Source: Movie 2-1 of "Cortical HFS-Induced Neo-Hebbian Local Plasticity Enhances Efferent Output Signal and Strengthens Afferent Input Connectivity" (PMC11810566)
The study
The authors apply high-frequency electrical stimulation (HFS) to the auditory cortex of rats and mice and test whether, and where, neural responses change, using field recordings, imaging, drugs and behaviour.

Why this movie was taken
It compares neurons near the stimulation site before and after HFS. Thy1-GCaMP6s transgenic mice, lightly anaesthetised with isoflurane and head-fixed, were imaged by two-photon microscopy through a cranial window. GCaMP6s (greyscale) is a calcium indicator, brighter when calcium rises, here in excitatory cortical neurons. A tungsten electrode in the cortex delivered single 0.5 ms probe pulses (ES) at 0.1 Hz. HFS was bursts of five pulses at 100 Hz, 10 bursts at 5 Hz per train, four trains. Three panels, labelled: Before HFS, After HFS, and After vs Before (apparently a difference image; not explained). A red dot appears beside the labels in some frames; it is not explained and may mark the probe pulse. Images were acquired at 5 Hz, field about 250 × 200 µm; movie playback timing is not stated, and no scale bar is visible.

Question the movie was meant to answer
How do the calcium responses of neurons in this plane to the probe stimulus compare before and after HFS?

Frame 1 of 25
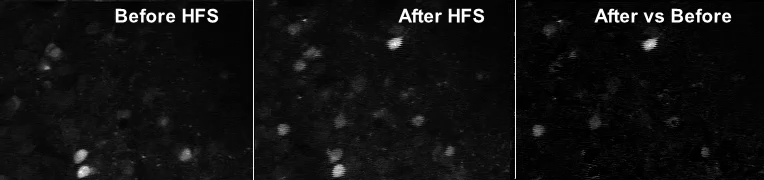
These are excitatory neurons of the auditory cortex, their somata scattered through a felt of axons and dendrites. When one fires, voltage-gated channels admit calcium, which GCaMP6s binds and reports. The indicator decays over hundreds of milliseconds to seconds, so it smooths over individual spikes. A 0.5 ms pulse from the tungsten electrode probably excites axons most readily, driving some cells directly and others through synapses, with inhibitory neurons (not reported here) shaping the spread. The same burst pattern delivered to auditory thalamus elsewhere potentiates its input to auditory cortex, through cholecystokinin and perhaps less through NMDA receptors than in other cortex (PMC12634044). The probe asks whether one pulse now recruits more, fewer or different cells.

No red dot is showing, so if it marks the pulse, this is probably baseline. Activity is sparse, as expected under light isoflurane, but the resting pattern differs between recordings. A close pair of somata is bright in both; its lower cell is nearly unchanged, while the upper is about a third dimmer after HFS, and another bright soma to their right has lost most of its signal. Meanwhile one soma that was almost dark is now the brightest cell, and several others exceed their earlier level. The comparison panel shows those gains but neither loss. Altered firing, changed resting calcium or a small focal shift could each explain this; the jagged soma edges after HFS are a scan-line offset.

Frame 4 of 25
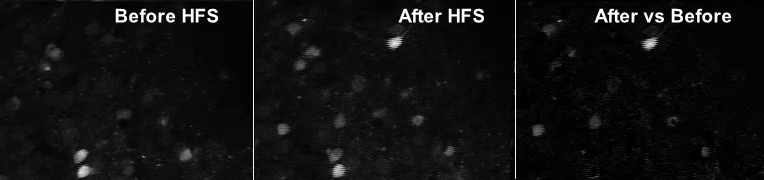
The network stays quiet over this interval. No red dot appears, and neither the neuropil nor any clear soma brightens in either condition. The soma that is brightest after HFS holds its level, as do the weaker cells that exceed their earlier signal. If these are consecutive 5 Hz images, they span only about 0.6 s, so steadiness weakens the idea of a fresh spontaneous transient but cannot exclude slow GCaMP6s decay or continuing firing. Persistently raised calcium, or a slightly different focal plane bringing that soma into view, remain possible.

Before HFS, a few already bright somata lose a little signal, the one to the right of the pair about 9%, while dimmer neighbours hold steady. That selectivity suggests they are slowly clearing calcium from earlier firing, although bleaching of the brightest cells could contribute. The comparison panel still displays gains only and so hides the cells that are dimmer after HFS. The baseline difference is mixed, and the evoked response is still untested.

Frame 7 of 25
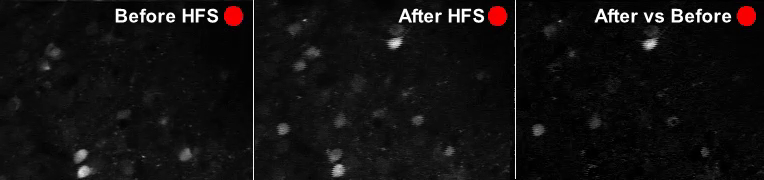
After HFS, the cortical network begins to respond in the very frame in which the red dot appears, whereas before HFS it stays flat. The neuropil, mostly axons, dendrites and synapses, brightens faintly across the whole field at frame 6 and is about 9% above its resting level by frame 7. A dim ring-shaped soma touching the brightest cell also gains roughly a third at frame 6. The other somata, including the brightest, have not yet risen, so the comparison panel still mainly reports the resting difference.

If the dot marks the probe, spikes driven directly would come within milliseconds and synaptic ones within tens of milliseconds, and GCaMP6s then takes a few hundred milliseconds to build. A diffuse signal leading most somata fits synchronous activity in afferent axons and dendrites, with few cells in this plane yet spiking. Under isoflurane, sensory stimuli elsewhere trigger population calcium waves at about 140 ms latency (PMC5658067), which would also fit. A spontaneous wave that happened to start here cannot be excluded from one sequence.

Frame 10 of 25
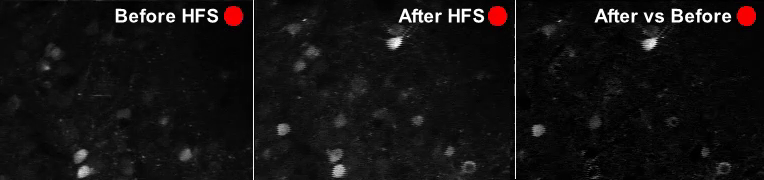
After HFS, the diffuse response is now turning into firing of individual excitatory neurons. The neuropil keeps brightening, to about 17% above rest at frame 10. Near the lower edge a dark soma starts to emerge at frame 8, is clear at frame 9 and roughly triples by frame 10; its ring fits GCaMP6s filling the cytoplasm but excluded from the nucleus. The isolated soma up and to the left of the close pair rises by about 30%, and at frame 10 the brightest soma, with a process, and the upper cell of the pair begin to rise too. Staggered onsets, with several other somata unchanged, argue against a focal shift.

Before HFS, no soma has joined, but a bright punctum and a short thin process in the mid-field gain signal from frames 8-9, so a few axons or dendrites there are active.

If these are consecutive 5 Hz images, the somata rise 0.4-0.8 s after the dot, late for directly driven spikes. Delayed recurrent firing, building on the earlier neuropil activity, is likelier, although a spontaneous wave would look similar. One sequence cannot establish potentiation.

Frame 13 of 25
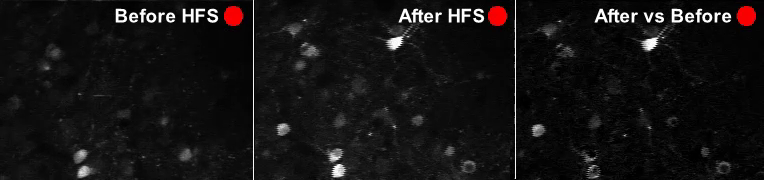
After HFS, excitatory neurons recruited at staggered times now peak together, while the somata before HFS stay flat. The brightest soma reaches the top of the display range as processes emerge from it; the lower close pair climbs steeply, its upper cell showing a process. The isolated soma up and to their left reaches about one and a half times its resting level, and cells in the upper left brighten too. Puncta and a short process appear in the mid-field. Spikes propagating back into dendrites would open calcium channels there, although rising GCaMP6s signal could also simply lift thin branches above the display threshold.

The ring-shaped cell has already peaked and the neuropil has levelled off, while several weaker somata hold steady, so recruitment is selective. Diffuse input first, somata later, suggests population activity driving repeated, perhaps recurrent, firing as well as indicator lag. Stronger synapses, weaker inhibition or a more excitable network state could all produce this.

Before HFS, the mid-field punctum peaks at frame 11 and stays raised beside a thin process, without a general neuropil rise. The contrast is therefore weak local signal against a broad response.

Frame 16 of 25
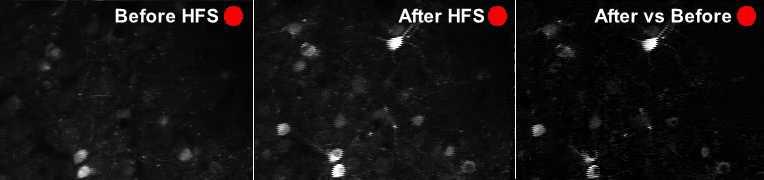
Before HFS, the network now becomes active as well, about 1.6 s after the dot if these are consecutive 5 Hz images. From frame 14 the neuropil brightens across the whole field and is about 14% above rest by frame 16, close to the gain seen after HFS but much later, and fine puncta and processes emerge within it. Almost no soma has followed yet. A delay this long is hard to reconcile with direct drive and fits a spontaneous population wave, which isoflurane commonly produces, or slow recurrent activity.

After HFS, the diffuse signal is receding while somata diverge. The ring-shaped cell fades steadily, and the neuropil and the faint branch running away from the brightest soma weaken, as pumps and exchangers clear calcium and GCaMP6s slowly releases it. The upper cell of the close pair still climbs to a peak at frame 15, and the isolated soma up and to the left stays high. The brightest soma and the lower pair cell are saturated, which could hide a decline.

Recovery under the dot suggests it does not mark continuous drive. The brightest cell's beaded process is probably a scan-line offset, not varicosities.

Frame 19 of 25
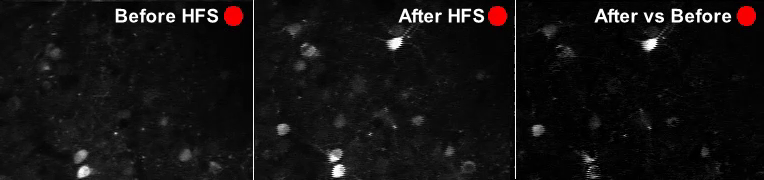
Before HFS, the late neuropil activity now recruits somata. A neuron beyond the weakly bright cell near the lower edge, faint at frame 16, more than doubles to a peak at frame 18, and the lower cell of the close pair rises by about a quarter to the display limit by frames 18-19. Puncta and thin processes brighten through the field, and the neuropil peaks at frame 18, about 18% above rest, matching the size of the earlier neuropil peak after HFS. Again the diffuse signal leads and somata follow, but here only two clear cells join.

The lower-edge neuron lies where the ring-shaped cell rose after HFS, so it is probably the same neuron, although its wedge-like outline leaves room for a neighbour or a slightly different plane. That cell's gain drops out of the comparison panel because the two recordings now match there, not because it recovered abruptly after HFS.

If it is the same cell, HFS did not newly enable it to fire; it fired about 1.6 s earlier after HFS, in step with an earlier population event. After HFS, the neuropil keeps falling, the pair's process fades, and the brightest somata stay high.

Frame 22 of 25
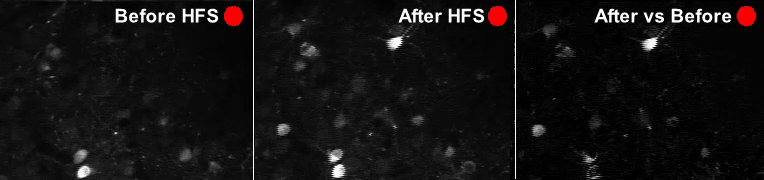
Both recordings are now in a slow recovery phase, with no further soma clearly recruited. Before HFS, the neuropil and the late-firing cell near the lower edge fade gradually, consistent with a short burst followed by calcium clearance, while the lower cell of the close pair reaches its plateau and a bright punctum in the lower mid-field stays high.

After HFS, the neuropil has fallen to about 5% above rest, and the ring-shaped cell has lost about half its gain nearly 2 s after its peak. In other Thy1-GCaMP6s cortex, signal after a visual response halves in roughly 0.4-0.5 s (PMC4177405), so this cell probably kept firing at a declining rate or carried a large calcium load. The brightest soma and close pair stay high more than 3 s after the dot came on, which points the same way, although saturation could hide a slow fall. The isolated soma up and to the left of the pair also remains about a third above its own resting level, so its gain over the other recording now combines a resting difference with a rise during the trial.

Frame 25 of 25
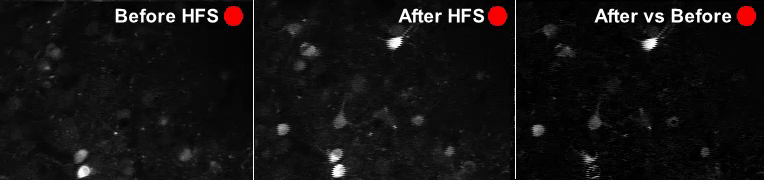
After HFS, another excitatory neuron becomes active late in the sequence, while the rest of the field is still recovering. A mid-field soma, already faintly visible, brightens at frame 24 and more at frame 25, to about one and a half times its level two frames earlier, when a tapering process emerges from it, with a fainter one on its other side. This probably reflects a burst whose spikes spread into the dendrites and opened calcium channels there, although a brighter indicator could also lift existing branches above the display threshold. Its neighbours hold steady, arguing against a focal shift.

If these are consecutive 5 Hz images, this rise begins more than 3 s after the dot and without any new neuropil rise, so spontaneous or local recurrent firing is likelier than direct drive. Before HFS, the same place stays dim, and the neuropil and late-firing cell keep fading while the lower cell of the pair remains high.

Overall, this sequence shows an earlier response after HFS and more responding somata, although the neuropil rises equally far in both. Different baselines, late firing in both conditions and a single example leave the link to the probe unproven; repeated trials would be needed.

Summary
Excitatory neurons in auditory cortex fire, calcium enters through voltage-gated channels, and GCaMP6s reports it with a lag. Times assume consecutive 5 Hz images, about 4.8 s in all. Both recordings are quiet in frames 1-5, but the resting pattern already differs: after HFS one previously dark soma is the brightest, several others are raised and a few are dimmer. The dot, possibly the probe, comes on at frame 6 (1.0 s) and stays on.

After HFS, neuropil across the field and one dim soma start to brighten in that same frame. A ring-shaped cell follows at frames 8-9, then the isolated soma up and to the left of the close pair, the brightest soma, the close pair and upper-left cells at frames 9-11. Neuropil peaks near frame 11 (2.0 s), most somata around frames 13-15. Neuropil and the ring-shaped cell then fade while the brightest cells stay high, and a mid-field neuron and its process brighten at frames 24-25 (4.6-4.8 s).

Before HFS, only a few mid-field puncta and a thin process respond from frames 8-9. Field-wide neuropil rises from frame 14 (2.6 s), peaks at frame 18 and recruits two clear somata, one near the lower edge and the lower cell of the pair, before fading.

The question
The movie answers partly. After HFS, the population response begins with the dot and involves about ten somata; before HFS it begins about 1.6 s later and involves about two. Compare frames 7, 13 and 18. The neuropil rise is about the same size in both, roughly 18% of the displayed resting level, so what differs is its timing and how many somata join. Many cells do not change in either recording.

It does not show that HFS strengthened synapses. Baselines differ at frame 1, the brightest somata saturate the display, and the dot's meaning is unstated. The comparison panel behaves as after minus before with losses set to zero, so it includes resting differences. Whether each sequence is one trial or an average is not stated, and one example per condition cannot separate evoked from spontaneous activity; baseline-corrected, repeated trials are needed.

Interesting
1. Neuropil activity of similar size starts with the dot after HFS but about 1.6 s late before it, and most recruited somata follow (frames 6 and 14). Under isoflurane, all-or-none calcium waves occur spontaneously and can be triggered by sensory stimuli at about 140 ms latency (PMC5658067). HFS may have let the probe trigger such a wave, or two spontaneous waves may simply have fallen at different times. Confidence in the timing difference is high, in its cause low. Onset times over many probe and no-probe trials, with local field recordings, would test it.

2. Resting calcium differs in both directions between recordings (frames 1-5). HFS may have redistributed ongoing activity, but a focal shift is also possible, although many dim landmarks match. Confidence in the difference is high, in its cause low. Repeated z-stacks, a calcium-insensitive red marker and sham-HFS controls would test this.

3. Persistently bright somata look filled even before they saturate (frame 1), whereas the ring-shaped cell shows a dark nucleus (frame 13). Nuclear filling was not seen in the original Thy1-GCaMP6 lines (PMC4177405), so these cells may be damaged or overloaded near the electrode, or simply cut above or below the nucleus. Confidence is low. Z-stacks, lower-gain imaging and long-term follow-up could separate these.

